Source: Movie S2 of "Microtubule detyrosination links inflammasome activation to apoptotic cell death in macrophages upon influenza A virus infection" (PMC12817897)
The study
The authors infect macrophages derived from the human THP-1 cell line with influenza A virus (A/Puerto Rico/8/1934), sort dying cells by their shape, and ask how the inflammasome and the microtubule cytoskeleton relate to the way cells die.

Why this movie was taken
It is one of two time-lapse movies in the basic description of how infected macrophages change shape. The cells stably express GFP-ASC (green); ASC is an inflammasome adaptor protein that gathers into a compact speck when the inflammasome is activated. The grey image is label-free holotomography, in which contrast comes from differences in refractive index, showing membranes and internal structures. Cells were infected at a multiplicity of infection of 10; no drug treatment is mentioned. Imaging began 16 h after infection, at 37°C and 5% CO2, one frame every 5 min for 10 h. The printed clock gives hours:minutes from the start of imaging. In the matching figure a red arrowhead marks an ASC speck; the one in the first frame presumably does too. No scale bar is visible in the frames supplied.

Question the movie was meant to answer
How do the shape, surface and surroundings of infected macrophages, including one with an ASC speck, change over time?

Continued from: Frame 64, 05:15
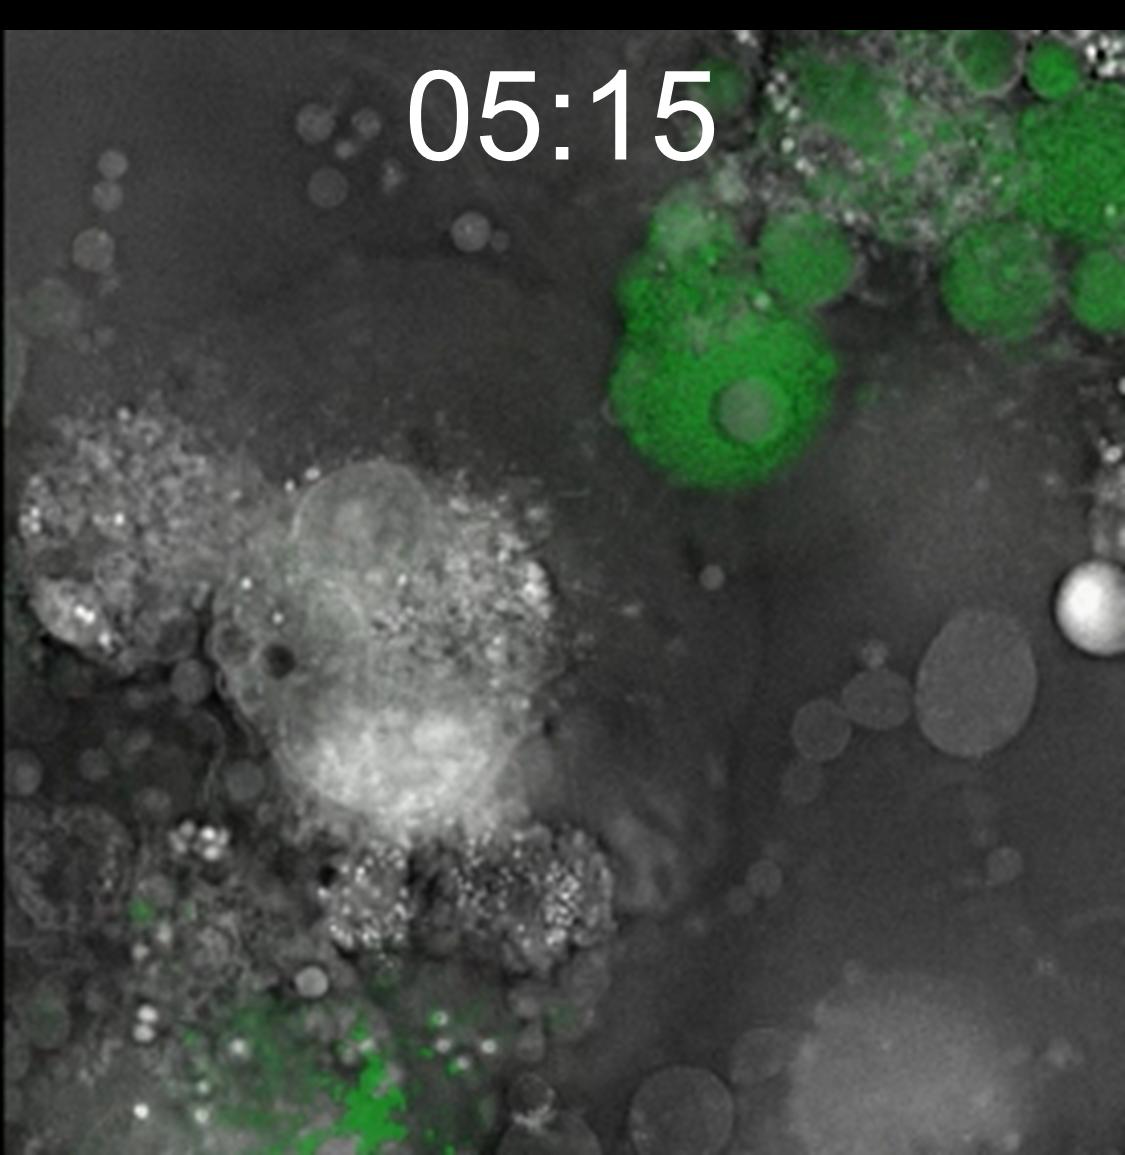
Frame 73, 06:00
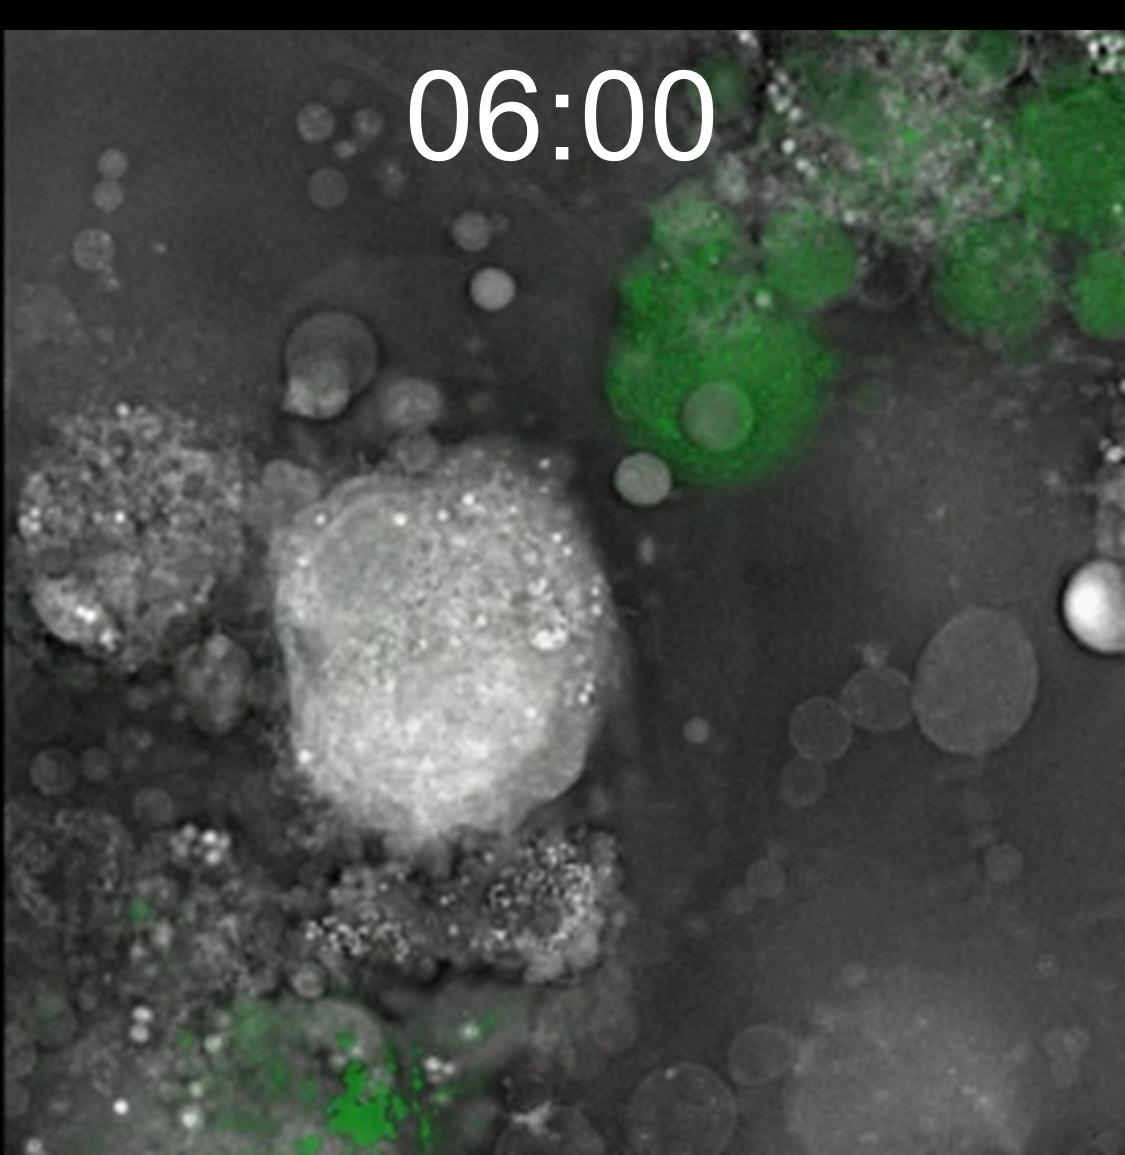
The marked macrophage switches from slow contraction to abrupt rounding. Through 05:55 it keeps two smooth nuclear envelopes, the lower with a prominent nucleolus, and lies within its thin, fixed lamella. By 06:00, within five minutes, the body is compact and sharply bordered and has pulled away from its granular neighbour. Parts of the former lamella's outline remain faintly visible in place, so the body has probably torn itself off a sheet or footprint left on the substrate. Failure of adhesions under strong actomyosin contraction would fit this speed.

Round vesicles now crowd its upper edge and others lie farther out, one enclosing denser material; they are probably blebs just shed or still tethered, although drift is possible. Its higher contrast suggests a thicker, perhaps condensed cell that has not emptied, arguing against wholesale rupture but not against gasdermin pores. Its vacuoles disappear, and only the upper nucleus keeps a faint outline, through overlying cytoplasm or true nuclear change. Contraction with blebbing resembles apoptosis, but the earlier speck leaves a caspase-1-driven route open.

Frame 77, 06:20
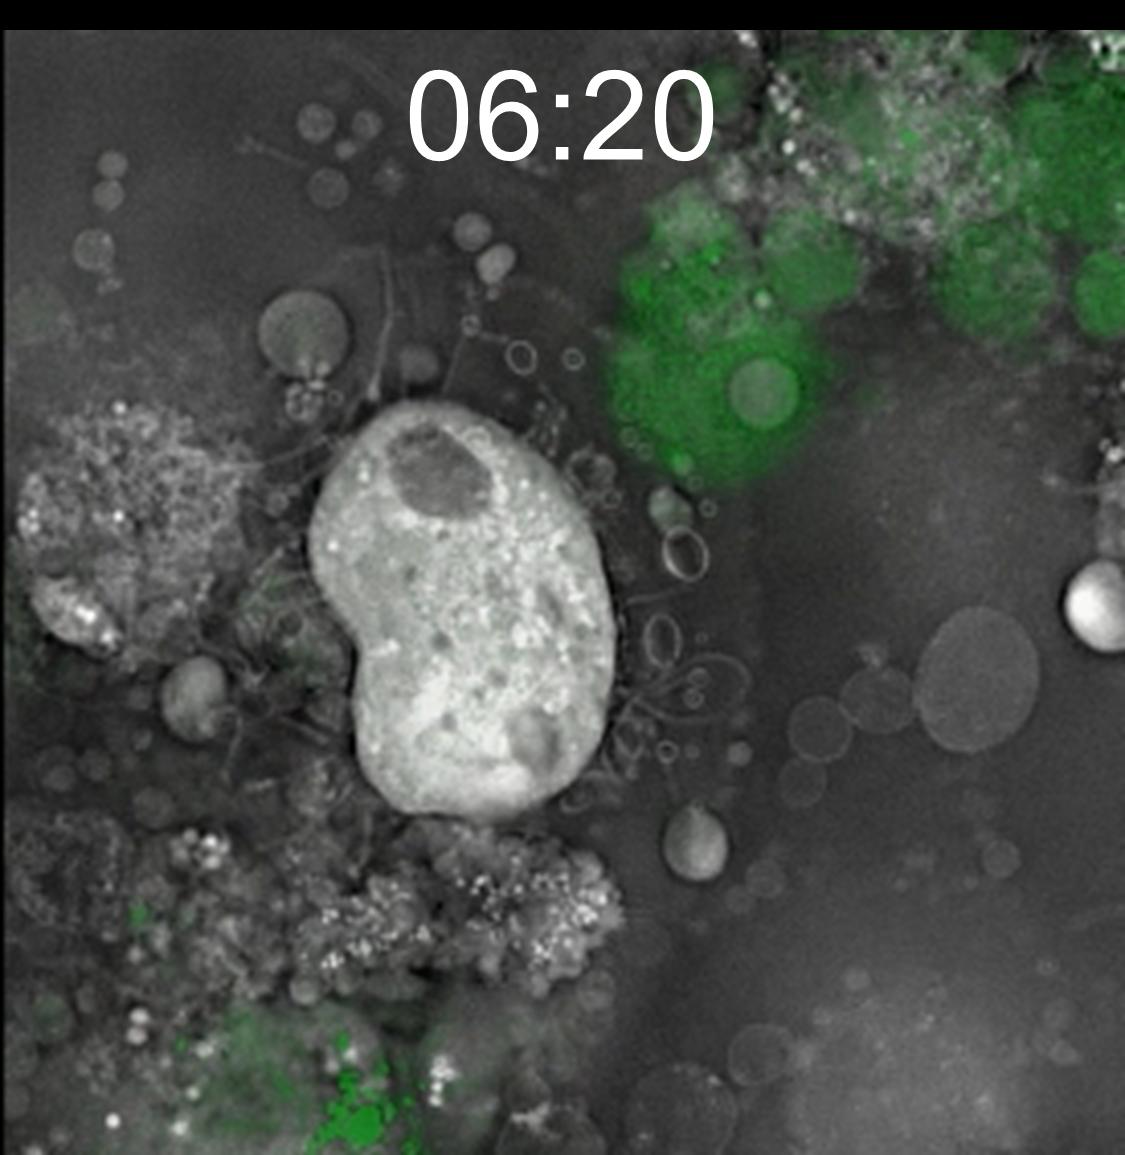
The marked macrophage has gone from rounding into a smooth, dense, detached-looking state. By 06:05 its ruffled margin is a clean contour, bean-shaped by 06:10, and high refractive index persists throughout, so it still holds concentrated contents, unlike the pale ghosts nearby. Continued cortical contraction with lost adhesion probably explains this. The body's surface no longer blebs, which weakens the blebbing argument for apoptosis.

Threads grow clearer around the body through 06:20, with thin-rimmed, nearly empty vesicles among them, and many lie within the outline of its former spread area, which stays faintly in place. Retraction fibres and leftover membrane rounding into vesicles would explain this. Apoptotic cells, including influenza-infected ones, leave such a footprint in other work (PMC12528690), though focus may have revealed some vesicles and no apoptotic marker is shown here. A dense sphere, probably a shed or tethered bleb, appears near the lower margin by 06:05 and then moves away.

Two low-index compartments sharpen from 06:10, and smaller ones follow by 06:15. The upper one lies beside the faint, granule-poor zone of the upper nucleus and does not replace it, so vacuoles from fluid uptake or swollen organelles are more likely than altered nuclei. No ASC speck is discernible.

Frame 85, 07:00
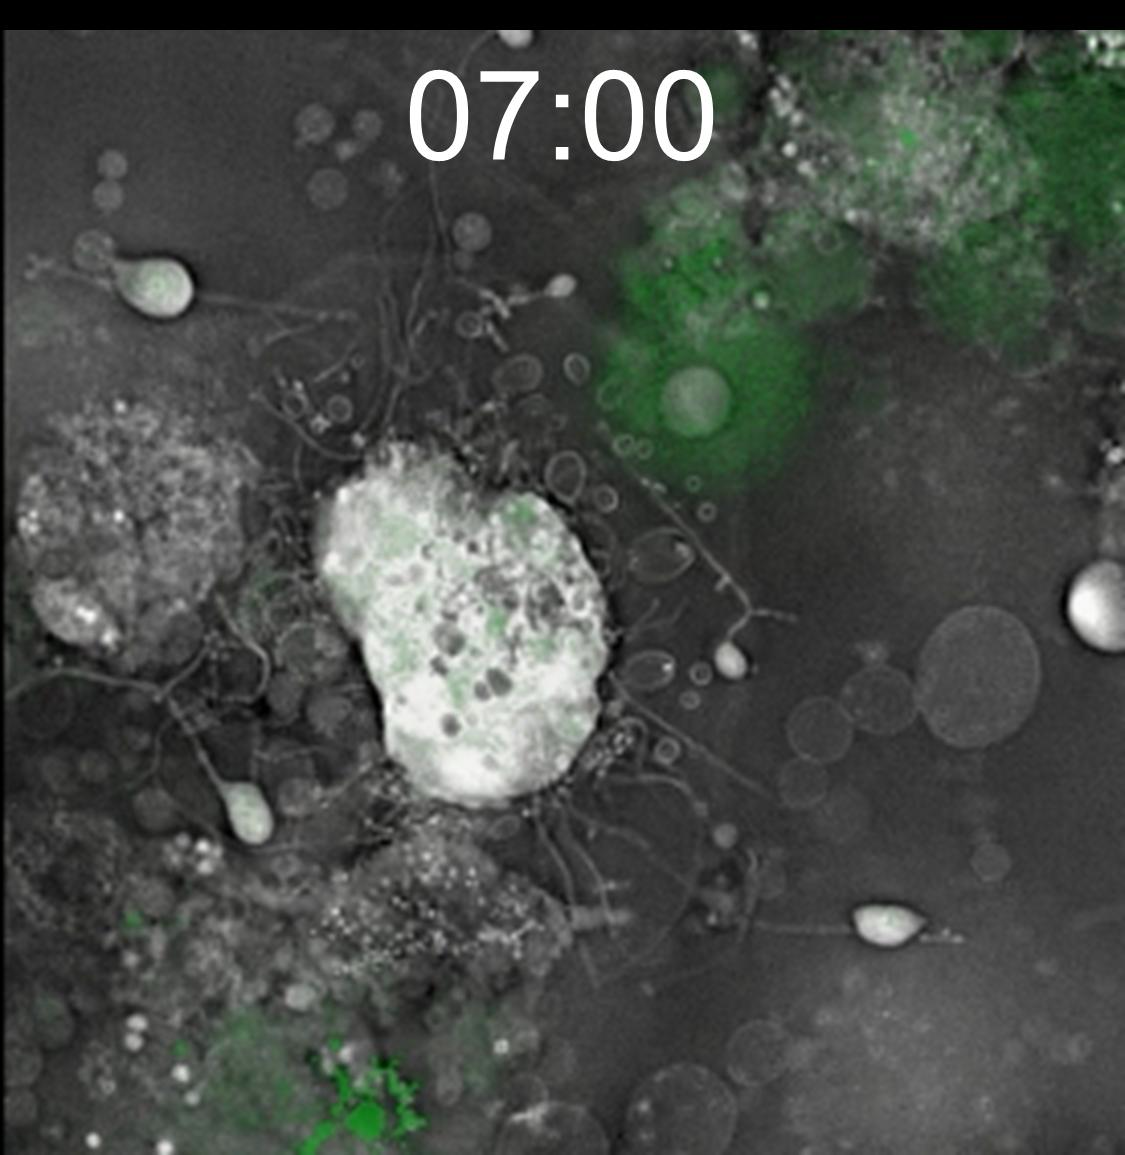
The marked macrophage enters a condensed, process-bearing stage: long threads tipped with dense bulbs now radiate from it, some branched. The spheres around it are evidently tethered. The one below moves outward on a thread and, by 07:00, lies more than a cell length from the body and well beyond the former cell edge; the pale one above condenses while moving away. Fibres left by retraction should end at the old edge, so outward growth is more likely, possibly microtubule-supported. The processes resemble apoptopodia of dying monocytes, which also form in influenza-infected THP-1 cells in other work (PMC7210108), but no cytoskeleton is labelled.

The body's refractive index rises as its outline area falls by about a fifth, mainly by 06:40, suggesting water loss with retained macromolecules and arguing against wholesale lysis, though not against small pores. Both large low-index compartments enlarge and sharpen until 06:35, showing streaks or granules inside. By 06:40 their outlines are lost and a rough notch replaces the upper one. A vacuole opening outward would explain the notch, and such emptying would help the cell shrink. Smaller compartments persist. Faint, patchy GFP-ASC signal appears and strengthens, perhaps as residual protein concentrates, but no distinct speck returns.

Beneath the cell, the two granular bodies join into one broad mass by about 06:45.

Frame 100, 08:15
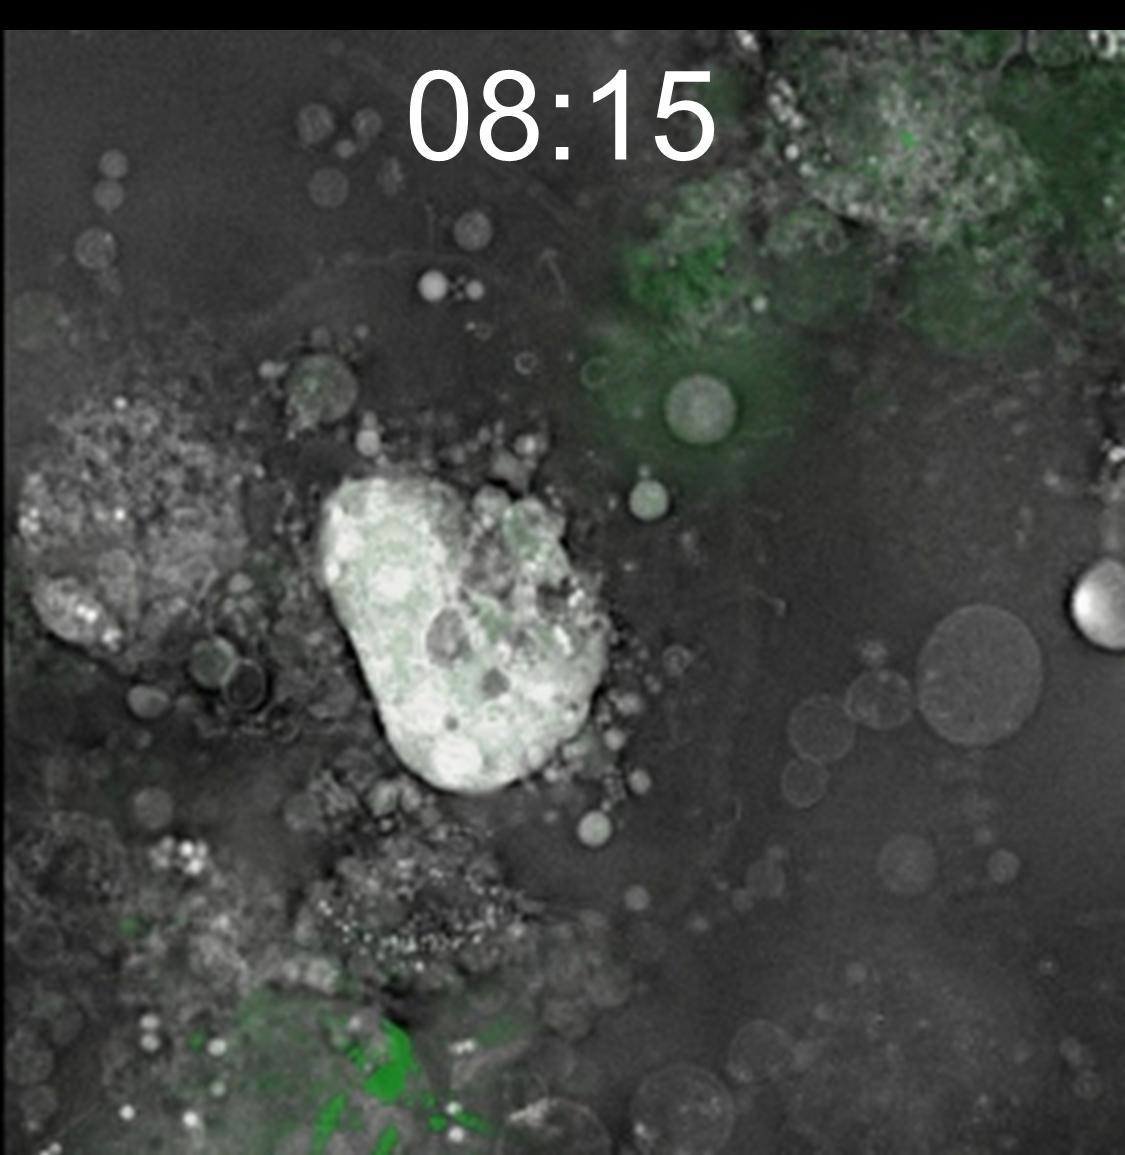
The marked macrophage loses its long processes while its body stays condensed, ending as a dense mass surrounded by small vesicles. The bulbs first stretch from teardrops into spindles; by 07:25 many threads have shortened or gone, and by 07:40 mostly kinked, beaded clumps remain close to the cell. Loss of internal support, perhaps microtubules, would let membrane tension retract the tubes and pinch them into spheres. Between 07:40 and 07:45 one long spindle gives way to a compact, weakly ASC-carrying sphere, so some protein cargo stays enclosed. The growing processes were therefore transient, and probably produced vesicles by collapsing as well as by extending.

The outline of the macrophage's former spread area stays in place as a thin line through about 08:05, long after the body left it, then breaks into fragments with short curled scraps by 08:15. A membrane footprint that finally comes apart would explain this.

Inside, two adjoining low-index compartments become one by 07:25, which favours fusing vacuoles over altered nuclei for these. High refractive index persists, so the contents have not escaped wholesale. A smooth, very dense round region near the lower margin could be condensed chromatin.

In the ASC-rich neighbour, GFP-ASC keeps fading, through leakage or bleaching.

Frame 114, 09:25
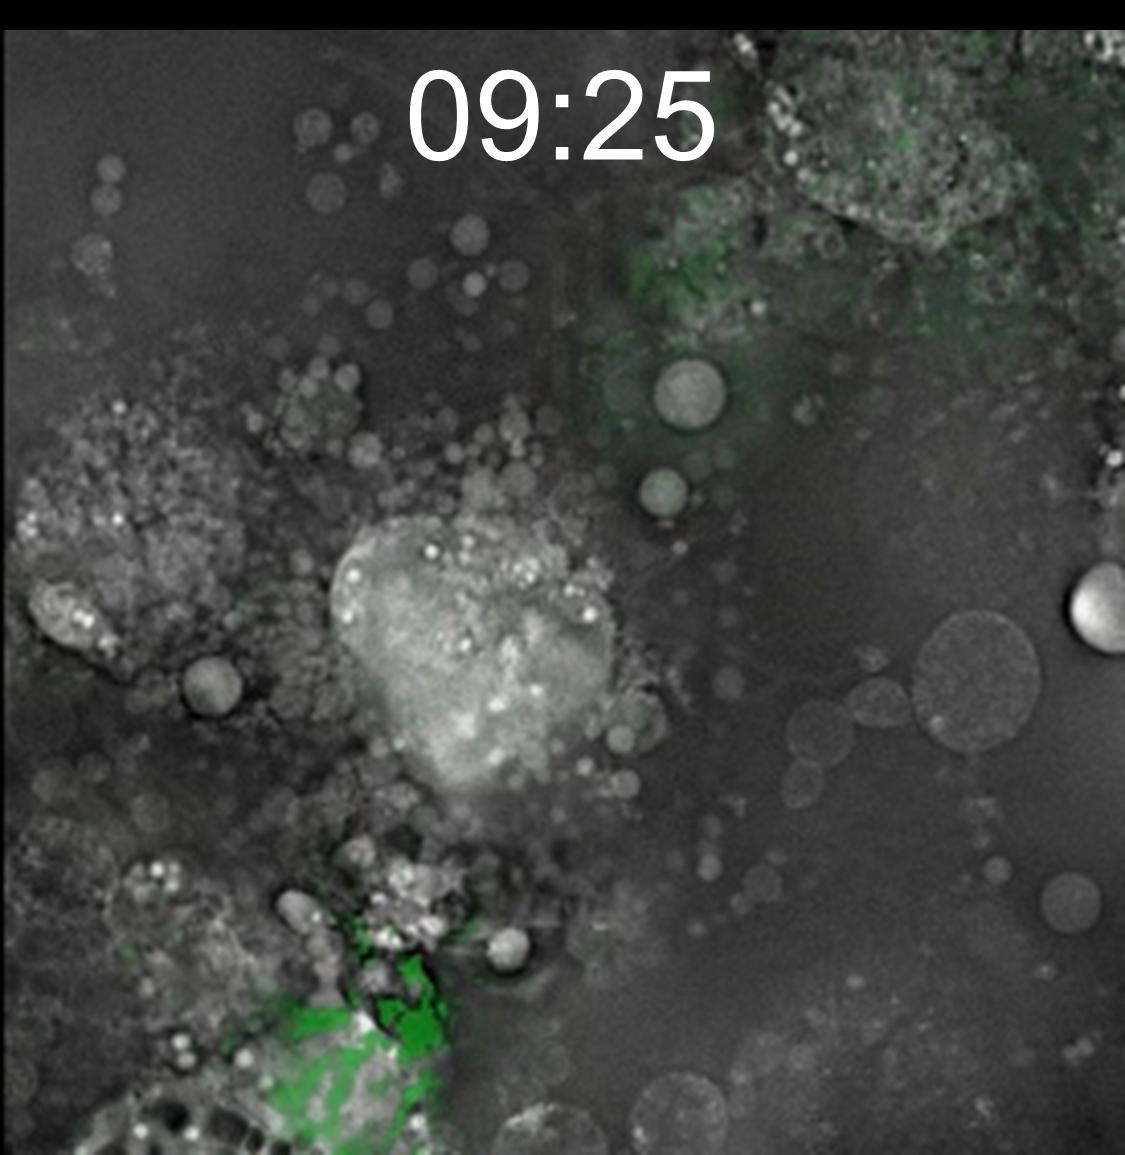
The marked macrophage is now probably losing its concentrated cytosol, a late permeabilization hours after its speck was seen. Its internal vacuoles fade by 08:50 while the body stays dense; refractive index then falls steadily from about 08:50, and the lower border blurs by 09:25. The body does not swell, which favours escape of macromolecules over simple dilution. Small, dense granules stay behind, perhaps lipid droplets or compacted organelles. Gasdermin pores, ninjurin-1 rupture or secondary necrosis could each explain this; vertical movement may contribute, although nearby vesicles stay sharp. My statement that its contents had not escaped wholesale therefore probably no longer holds. The dense round region I suggested was chromatin is also lost.

The broad granular mass beneath it contracts: between 08:25 and 08:40 it draws into a compact cluster ringed by dense, round to spindle-shaped bulbs, which are mostly rounder by 09:25. This resembles the marked cell's earlier bulb-tipped processes, so that behaviour may not be unique to it. A separate ASC-carrying cell lies just below, and its clumped ASC reaches the base of the cluster from 08:40; whether the two are connected is unclear. Two touching vesicles beside the marked cell give way to one denser sphere by 08:25, through fusion or drift.

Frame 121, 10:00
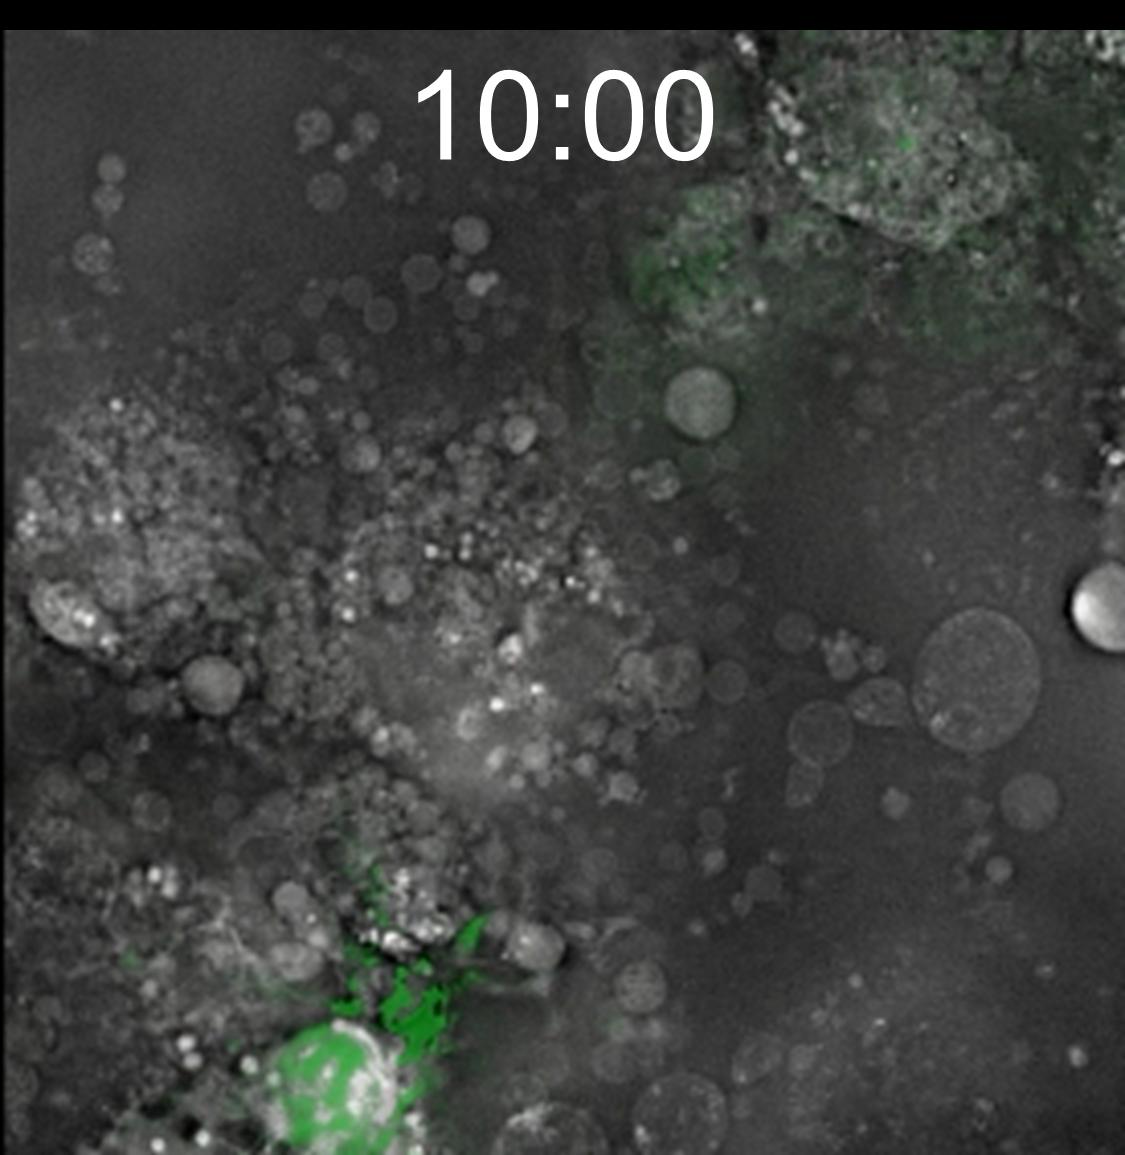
The marked macrophage has now lost most of its concentrated cytosol, ending as a granular remnant ten hours after its speck was seen. Its refractive index falls gradually, fastest early in this interval, before about 09:35, and its smooth border disappears. Many dense granules keep their places and stay sharp, so vertical movement, which I left open, is now an unlikely main cause. Soluble macromolecules probably escaped through a failing membrane while lipid droplets, organelles or insoluble material stayed behind. The faint GFP-ASC haze goes too. The loss takes about an hour without ballooning, but that cannot separate gasdermin- or ninjurin-1-driven lysis from secondary necrosis.

By contrast, the small ASC-carrying sphere that formed from one of its processes gives way within five minutes, by 09:35, to a faint remnant, probably by rupture, so packaged cargo can be released later and all at once. The larger dense sphere nearby, once the inclusion over the ASC-rich neighbour's bleb, persists.

The ASC-carrying cell below rounds up its main body. Around the granular cluster above it, one bulb stretches again by 09:45 and becomes paler, while another bends and separates into rounder lobes, so their earlier rounding was not final.

